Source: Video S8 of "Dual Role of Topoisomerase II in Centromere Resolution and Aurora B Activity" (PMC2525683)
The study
The authors use RNAi, drugs and live 4D microscopy to ask what topoisomerase II, an enzyme that untangles DNA, does during mitosis in cultured Drosophila S2 cells.

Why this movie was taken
It tests the timing of the enzyme's action. S2 cells stably express GFP-α-tubulin (spindle microtubules) and CID-mCherry (centromeres). The topoisomerase II inhibitor ICRF-187 was added during filming, to a final 50 µg/ml, after the chromosomes had reached the metaphase plate with bipolar attachment. Left panel: merge, tubulin green and CID red. Middle: CID alone, black on light (the caption says CID-GFP, but the line carries CID-mCherry). Right: GFP-α-tubulin alone, black on light. Each time point is a confocal Z-stack of ten sections covering 10 µm, taken every 30 s. The caption says the time of drug addition is indicated; no clock or scale bar is visible in the first and last frames.

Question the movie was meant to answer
What happens to the centromeres, and to their relation to spindle microtubules, when topoisomerase II is inhibited at this stage?

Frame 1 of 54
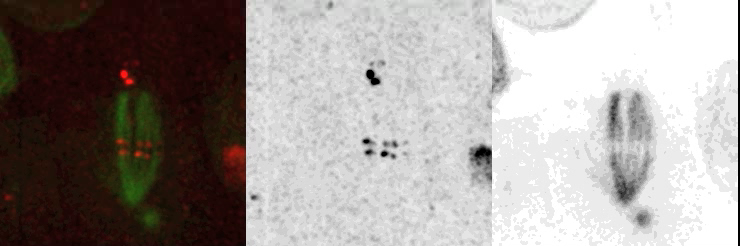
This S2 cell is in metaphase, holding its sister chromatids bi-oriented on a bipolar spindle. CID, the centromeric histone H3 variant, marks where each kinetochore is built. It forms several pairs of dots in two rows across the equator, one sister facing each pole. GFP-α-tubulin shows thick kinetochore fibres running from the poles toward these rows, with sparser microtubules between sisters. The fibres pull sisters apart while cohesin and any remaining DNA catenation resist, so the spacing within a pair reports that tension. Normally separase cleaves cohesin at anaphase, and topoisomerase II must have removed the remaining DNA links for the sisters to part cleanly.

The spindle is not perfectly regular. One pole is focused, while at the other the fibres end in two separate bundles. A tubulin-rich spot beyond the focused pole is probably a detached centrosome, which is common in S2 cells. Bright CID dots beyond the split pole may be an unaligned chromosome, although without a DNA marker I can't be sure.

ICRF-187 traps topoisomerase II as a closed clamp on DNA without the strand breaks that poisons cause. Adding it now asks whether centromeres still need the enzyme after bi-orientation. Nothing here shows a drug effect, so this is the reference state.

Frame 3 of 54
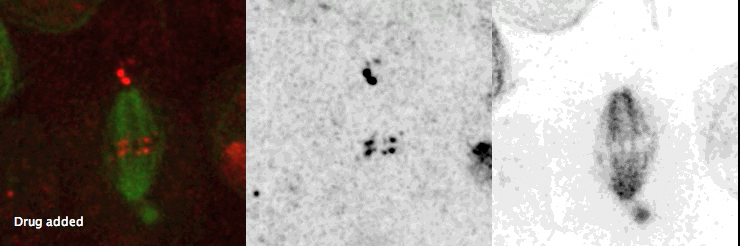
The cell is still in metaphase as ICRF-187 goes in, about one minute into filming, and its centromeres remain bi-oriented. CID still forms paired sister dots in two rows across the equator. Some pairs look slightly closer together than at the start, but the change is no larger than the variation between successive time points, so I would not read it as lost tension. That is reasonable, because the drug must first enter the cell and trap topoisomerase II during its catalytic cycle, and cohesin should still be holding the sisters.

The kinetochore fibres have become less distinct within a broader, more even haze of tubulin, and the two bundles at the split pole now converge. That pole was therefore probably not stably split. The blurring coincides with drug addition and could be a small focus or cell shift, so it is weak evidence for microtubule loss. The bright CID dots beyond that pole have not joined the plate.

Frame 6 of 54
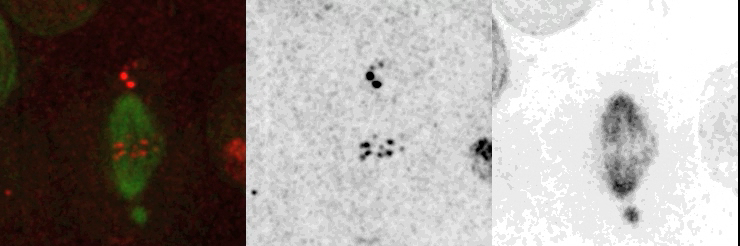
Two minutes or less after ICRF-187 was added, the cell is still holding metaphase. CID remains in paired dots in two rows across the equator, so sister centromeres are still bi-oriented, and neither sister has moved poleward. Their spacing widens a little and then narrows again, which looks more like ordinary metaphase fluctuation than lost tension. Cohesin is probably still holding the sisters, so blocking topoisomerase II would not necessarily alter this attachment yet.

The spindle keeps its two poles and much the same length. Tubulin-dense regions shift within it without a steady decline, so the haze noted earlier was not the start of microtubule loss. The presumed detached centrosome swings steadily into line with its pole, probably moved by motors or its own astral microtubules, but does not rejoin it.

The bright CID dots beyond the opposite pole resolve into two distinct spots and stay outside the spindle, with no visible fibre reaching them.

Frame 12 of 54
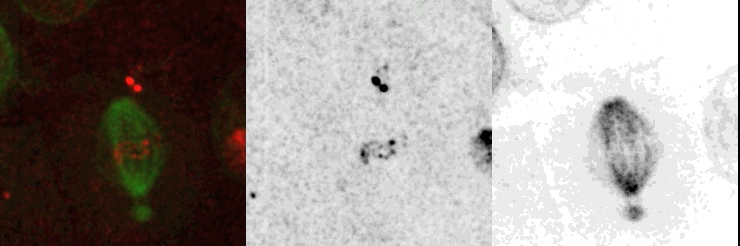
For most of this interval the cell still holds metaphase. About four minutes after ICRF-187 went in, CID still forms paired sister dots in two rows, so blocking topoisomerase II has not quickly undone bi-orientation. The plate and spindle axis tilt together, which suggests the whole spindle is turning with its attachments intact.

In the latest time point the rows lose their order. The CID dots are fainter and more scattered, and those at one edge of the plate merge into a cluster instead of clear pairs. This could be the first sign of sisters disengaging or attachments changing, but a twist of the plate in depth would look similar, and one time point can't separate these. No sister set has moved clearly poleward, so I would not call anaphase yet.

Individual fibre bundles have become more distinct along the spindle, arguing further against drug-induced microtubule loss. The two bright CID spots stay outside the spindle.

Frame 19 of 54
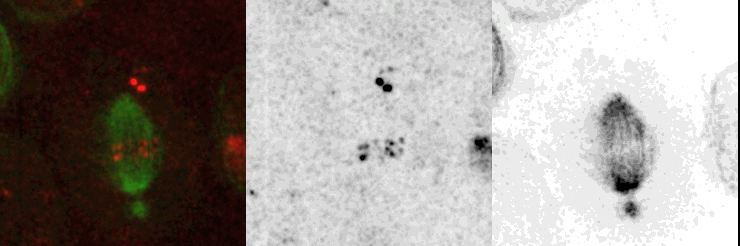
The cell still holds metaphase about eight minutes after ICRF-187 went in, and its sister centromeres end this interval paired across the equator. The disorder in the last note was not over at once: CID stays clustered and uneven at one edge of the plate for about two and a half minutes, then the two facing rows are clear again. The gap between rows never widens during that time, so it was not the start of disengagement; pairs turning in depth or shifting on their fibres would explain it. Fibre pull and sister linkage still seem balanced, probably through cohesin, and blocking topoisomerase II has not visibly weakened bi-orientation.

In the latest time point the pairs gather into two groups with few dots between. This may be centromeres shifting sideways within the plate, but it is only one time point.

The spindle keeps its length and fibres. Tubulin gathers more densely at the pole next to the detached centrosome, whose shape alternates between pointed and blunt, suggesting fibre ends are refocusing there.

The two bright CID spots still have not moved toward the plate. They are far brighter than the aligned centromeres, so my unaligned-chromosome reading is less secure; a CID aggregate is also possible.

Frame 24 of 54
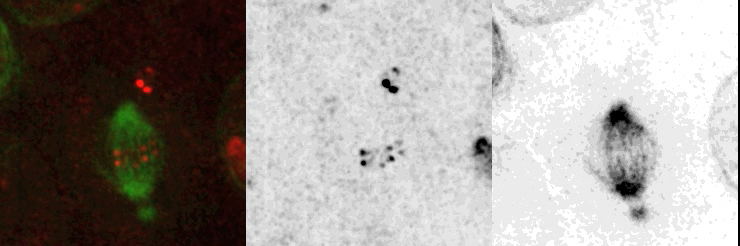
The cell still holds metaphase about ten minutes after ICRF-187 went in, and its sister centromeres stay bi-oriented. CID dots remain in two facing rows with little net change in spacing, so neither sister set has started toward a pole. The two-group arrangement from the last note loosens, then returns, which fits centromeres shifting within the plate while linked to their sisters. Trapped topoisomerase II therefore still has no visible effect on attachment.

The spindle changes more. Tubulin becomes dense at the pole that was less focused at the start, so by the latest time point both poles are dense and the equator relatively sparse. Fibre ends may be gathering there, but intensity fluctuates too much to call this anaphase preparation. A thin microtubule bundle splays from the flank of the other pole, probably not bound to the plate.

The spindle drifts slightly away from the bright CID spots, which don't follow it. This further suggests they aren't attached. A fainter dot beside them leaves their identity open.

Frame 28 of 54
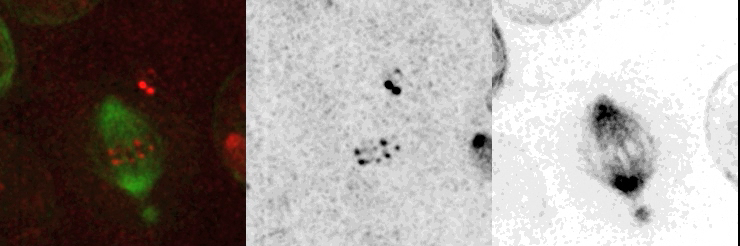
The cell still appears to hold metaphase about twelve and a half minutes after ICRF-187 went in. The spindle is turning as a unit with its bi-oriented sister centromeres attached. The pole far from the detached centrosome swings sideways over successive time points while the other moves little, and the CID rows tilt with the spindle axis. Over the last three time points the two rows sit about 15% further apart than their metaphase average. That is at the upper edge of the earlier fluctuation, so it could be a rise in tension or the very start of sister separation, but it is too small to call. The turning could come from cortical pull on astral microtubules or from cell movement; the frames can't tell which.

Tubulin stays dense at both poles, though unevenly, and is sparser at the equator, where distinct bundles now cross between tubulin-poor gaps. Chromosomes may exclude microtubules from those gaps, but DNA is unlabelled. The splayed bundle fades into a diffuse flank, so it was not a lasting structure.

The bright CID spots stay put as the nearby pole swings away, further evidence that they aren't attached. This long metaphase alone doesn't show a drug-induced delay, because there is no untreated cell for comparison.

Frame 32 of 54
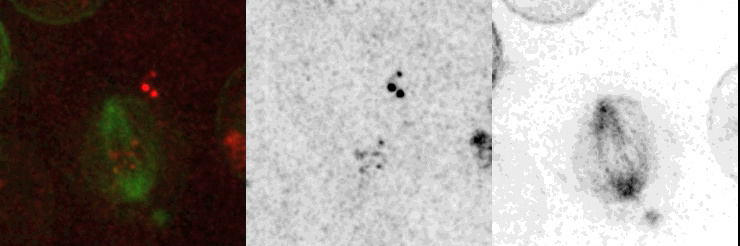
Sister centromeres are now moving apart, about fourteen and a half minutes after ICRF-187 went in, the first sustained change since bi-orientation. The gap between the two CID rows widens step by step over two minutes, to about one and three-quarter times its metaphase average. Individual dots become fainter and the rows less orderly, so the sisters are not parting as two clean sets. A tilt in depth could add disorder, but the earlier disorder came without this widening.

GFP-α-tubulin falls at both poles over the last few time points, leaving distinct bundles along the spindle, some bowed outward at the flank, within a rounder tubulin haze. Sister separation together with thinning poles fits anaphase onset, in which separase cleaves cohesin and kinetochore fibres draw sisters poleward. Neither separase nor cohesin is marked, so loss of cohesion during a long metaphase remains possible. Pole-to-pole length hardly changes, so the spindle has not begun clear elongation.

The turning has largely stopped. The detached centrosome drifts a little away from its pole. A fainter CID dot is again clear beside the two bright spots, and all three remain outside the spindle, still unattached.

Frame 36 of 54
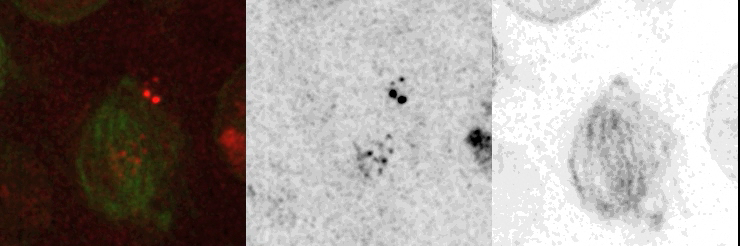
Sister centromeres have stalled partway apart while the spindle around them takes an anaphase-like form, about sixteen and a half minutes after ICRF-187 went in. The gap reached earlier, about one and three-quarter times the metaphase spacing, does not grow further over these two minutes, and the CID dots remain one loose cluster near mid-spindle. In an untreated S2 cell filmed the same way for this study, the gap grew about fivefold within four minutes of visibly widening, and each set closed on its pole as a compact group.

GFP-α-tubulin drops at one pole and then the other. The focused poles give way to a barrel of roughly parallel bundles, some bowed along the flank, that is about a third wider and about a tenth longer. Polar thinning with longer bundles also occurs in that untreated cell as it enters anaphase B, so interpolar bundles are probably growing or sliding here, although cell flattening could add to the widening.

If separase has acted, remaining DNA links that trapped topoisomerase II cannot resolve may be holding sisters back. Residual cohesin or failing kinetochore fibres could look the same, since neither is marked here.

The spindle end now nearly reaches the detached centrosome, and a small tubulin spot appears beyond the opposite pole, possibly the other centrosome.

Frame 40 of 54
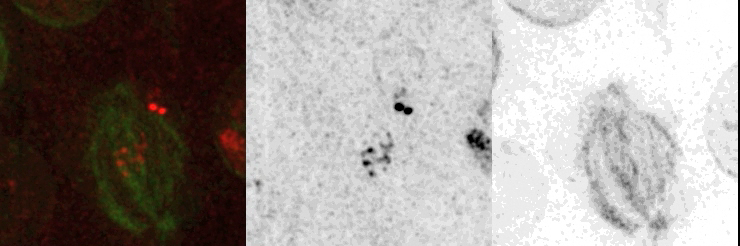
The spindle lengthens a little further, about eighteen and a half minutes after ICRF-187 went in, yet its centromeres still do not move toward the poles. GFP-α-tubulin resolves into long bundles that bow out along both flanks, with tubulin-poor gaps between them and the central fibres, and the whole array extends by roughly a tenth until its bundles reach the centrosome. This resembles anaphase B sliding and growth of interpolar microtubules, but slower and with strong bowing. The bundles could be buckling between constrained ends, though reshaping of the cell could also do this. The central fibres converge beside the centrosome, so that pole is partly focused.

The CID dots stay mid-spindle and end as two loose groups lying more side by side than one toward each pole, and they cover no more of the spindle axis than two minutes ago. A longer spindle with centromeres left in the middle means that elongation is not pulling the sister sets apart. Remaining DNA links may be holding them, but residual cohesin or weak kinetochore pull remains possible. The brightest two CID spots stay outside the spindle, now close to its flank.

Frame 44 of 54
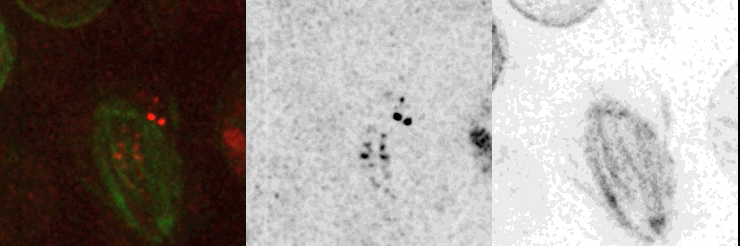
The centromeres begin to spread out along the spindle axis, about twenty and a half minutes after ICRF-187 went in, but still not as two sets. Over two minutes the length of spindle they occupy grows by about half while the cluster narrows. The CID dots sort into two columns running roughly along the spindle, with fainter dots straggling toward the centrosome-marked pole. This differs from the early rows, which crossed the equator with sisters facing opposite poles. Some sisters may be pulled poleward while others lag on linked chromatids, which would string them out like this. Chromosomes that have rotated or changed attachments while still paired could look similar. Individual sisters can't be followed, so failed DNA unlinking remains a hypothesis.

The spindle stops elongating and tightens. GFP-α-tubulin shows the bowed flanks drawing in, and the pole away from the centrosome retracts and becomes blunt, while a dense spot persists at the centrosome. The spindle is nevertheless still about 40% longer than its late-metaphase body. Microtubule turnover or cell rounding could both narrow it.

The bright CID spots remain just outside the flank.

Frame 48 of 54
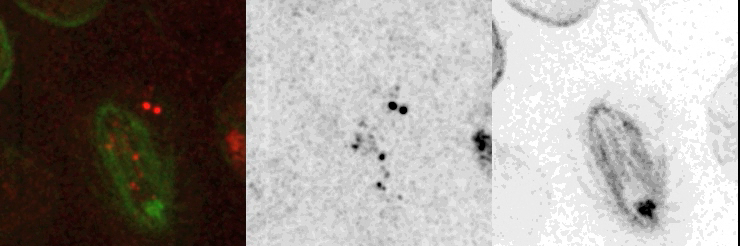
The centromeres are spreading along the spindle axis, about twenty-two and a half minutes after ICRF-187 went in, but not as two equal sister sets. The two CID columns slide past each other over two minutes: one group shifts slightly toward the far pole while dots of the other become strung toward the centrosome-marked pole. Some centromeres may at last be moving poleward. Since paired and single dots can't be told apart here, these could be separated sisters held back by DNA links, or unseparated pairs pulled to one pole.

GFP-α-tubulin rises steadily at the centrosome, which now sits within the spindle's end as a compact, dense aster, so it no longer looks detached. It is probably nucleating more microtubules or gathering their ends. The opposite end tapers and the spindle narrows without elongating, so this is still not a normal anaphase B. Fibres persist, making wholesale microtubule loss an unlikely cause of the uneven movement.

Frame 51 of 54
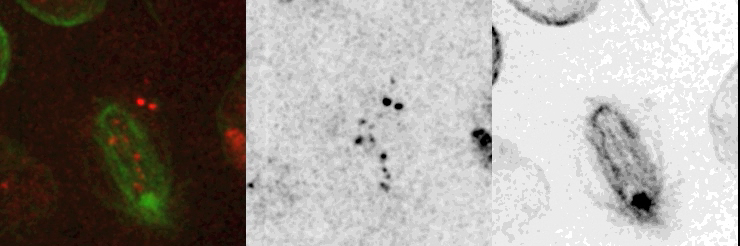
The centromeres largely hold their places along the spindle rather than completing poleward movement, about 24 minutes after ICRF-187 went in. The CID dots nearest the centrosome remain as a short chain, one bright dot stays fixed near mid-spindle, and the other group stays toward the far pole with only small shifts. The faint dot closest to the aster disappears and none replaces it. Two equal sister sets still don't form. Unresolved DNA links could hold separated sisters back, but unseparated pairs with unbalanced attachments could produce the same stall.

The centrosome keeps its compact aster and shifts slightly inward, so the gap to the CID chain narrows without the chain advancing. Its tubulin signal rises, but a neighbouring cell brightens in step, so most of this rise is probably display scaling; measured against its own spindle the aster gains only modestly and does not get larger. The far pole remains an arc of bundles with no comparable aster, so the spindle stays asymmetric. Long fibres persist and the spindle does not elongate, so the stall is not explained by wholesale microtubule loss.

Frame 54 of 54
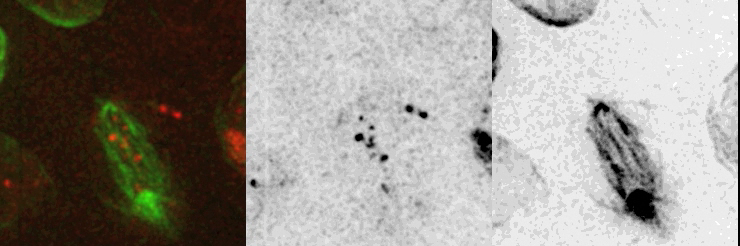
The cell ends the movie without segregating its centromeres into two sets, about 25.5 minutes after ICRF-187 went in. CID is strung along most of the spindle: most dots lie in the half away from the aster, some close to the far pole, a bright one stays near mid-spindle, and the chain toward the aster is reduced to one spot that now lies against the aster's edge. That centromere has probably met the pole partly because the aster moved inward. The others of the chain could have merged, moved back or left focus.

Both spindle ends look stronger: the far pole condenses from an arc into a dense cap, and the aster is brighter. Neighbouring cells brighten by a similar factor, so much of this rise is probably display scaling. Fibres persist, and neither elongation nor a furrow appears.

The two bright CID spots drift away together, again independent of the spindle.

Overall, blocking topoisomerase II did not quickly undo bi-orientation. The sister rows later began to part, stopped early, and were then drawn out unevenly along a spindle that had elongated. Unresolved sister DNA links are a plausible cause; without DNA or cohesin markers, this movie alone can't prove it.

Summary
The cell begins in metaphase, with kinetochore fibres pulling paired sister centromeres toward opposite poles while sister linkage, normally cohesin plus any remaining DNA catenation, resists. ICRF-187 goes in at about 1 min. For the next 12 min CID stays in two rows a steady distance apart, apart from disorder at one plate edge between about 5.5 and 8 min, and the spindle turns with its centromeres attached. From about 13 min the rows move apart, reaching about 1.75 times their metaphase spacing at 15.5 min, as tubulin begins to leave the poles. This looks like anaphase onset. The sisters then stall for about 4 min near mid-spindle while the spindle becomes a wide barrel of bowed bundles and lengthens by about 40%. From about 20 min the centromeres string out along the axis, the spindle narrows and shortens slightly, and one end gains a dense aster around the formerly detached centrosome. At 26.5 min most CID dots lie in the half away from that aster, with one spot against it and one lagging mid-spindle. Two equal sets and a furrow never appear.

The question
Centromeres do not let go when topoisomerase II is inhibited after bi-orientation: they stay in facing rows through about frame 28. Their sisters then begin to part (frames 28–32) but stop early (frames 32–40), and are later distributed unevenly along a spindle that still has fibres (frames 44–54), so wholesale microtubule loss is not the cause. In an untreated cell filmed the same way in this study, the sister gap grew about fivefold within four minutes of visibly widening and two compact sets reached the poles as the spindle lengthened. A cell exposed to the drug for an hour before filming also ended with uneven groups and stragglers. This suggests that timely segregation still needs the enzyme after bi-orientation, probably to clear remaining DNA links. The frames do not show individual attachments, cohesin or DNA, and one treated cell cannot prove the cause. One alternative is uncoordinated loss of cohesion during a long metaphase, which scatters chromosomes in human cells, though typically after hours of arrest (PMC3149067).

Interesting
1. The centrosome beyond one pole is incorporated into the spindle, and its aster grows relative to the neighbouring cell mainly in frames 44–48. It may be nucleating more microtubules or gathering their ends, making pull unequal. Later brightening mostly follows display scaling. Calibrated tubulin intensity, a γ-tubulin marker and EB1 tracking would test this.

2. Bright CID spots stay outside the spindle and move together, independently of it; the brightest two drift slightly further apart near the end. They could be an unattached chromosome, which could itself prolong metaphase through the checkpoint, or a CID aggregate. I am confident they aren't stably attached, but not what they are. DNA, Ndc80 and Mad2 markers would distinguish these.

3. The spindle elongates while its centromeres stay behind (frames 32–40), with fibres bowing outward. This fits anaphase B pulling against linked chromatids, and its limited extent compared with the untreated cell, which lengthened by about 80%, could reflect that restraint. A change in cell shape could contribute, so my confidence is moderate. Cyclin B and cohesin reporters, a DNA marker, a cell outline and solvent controls would test it.

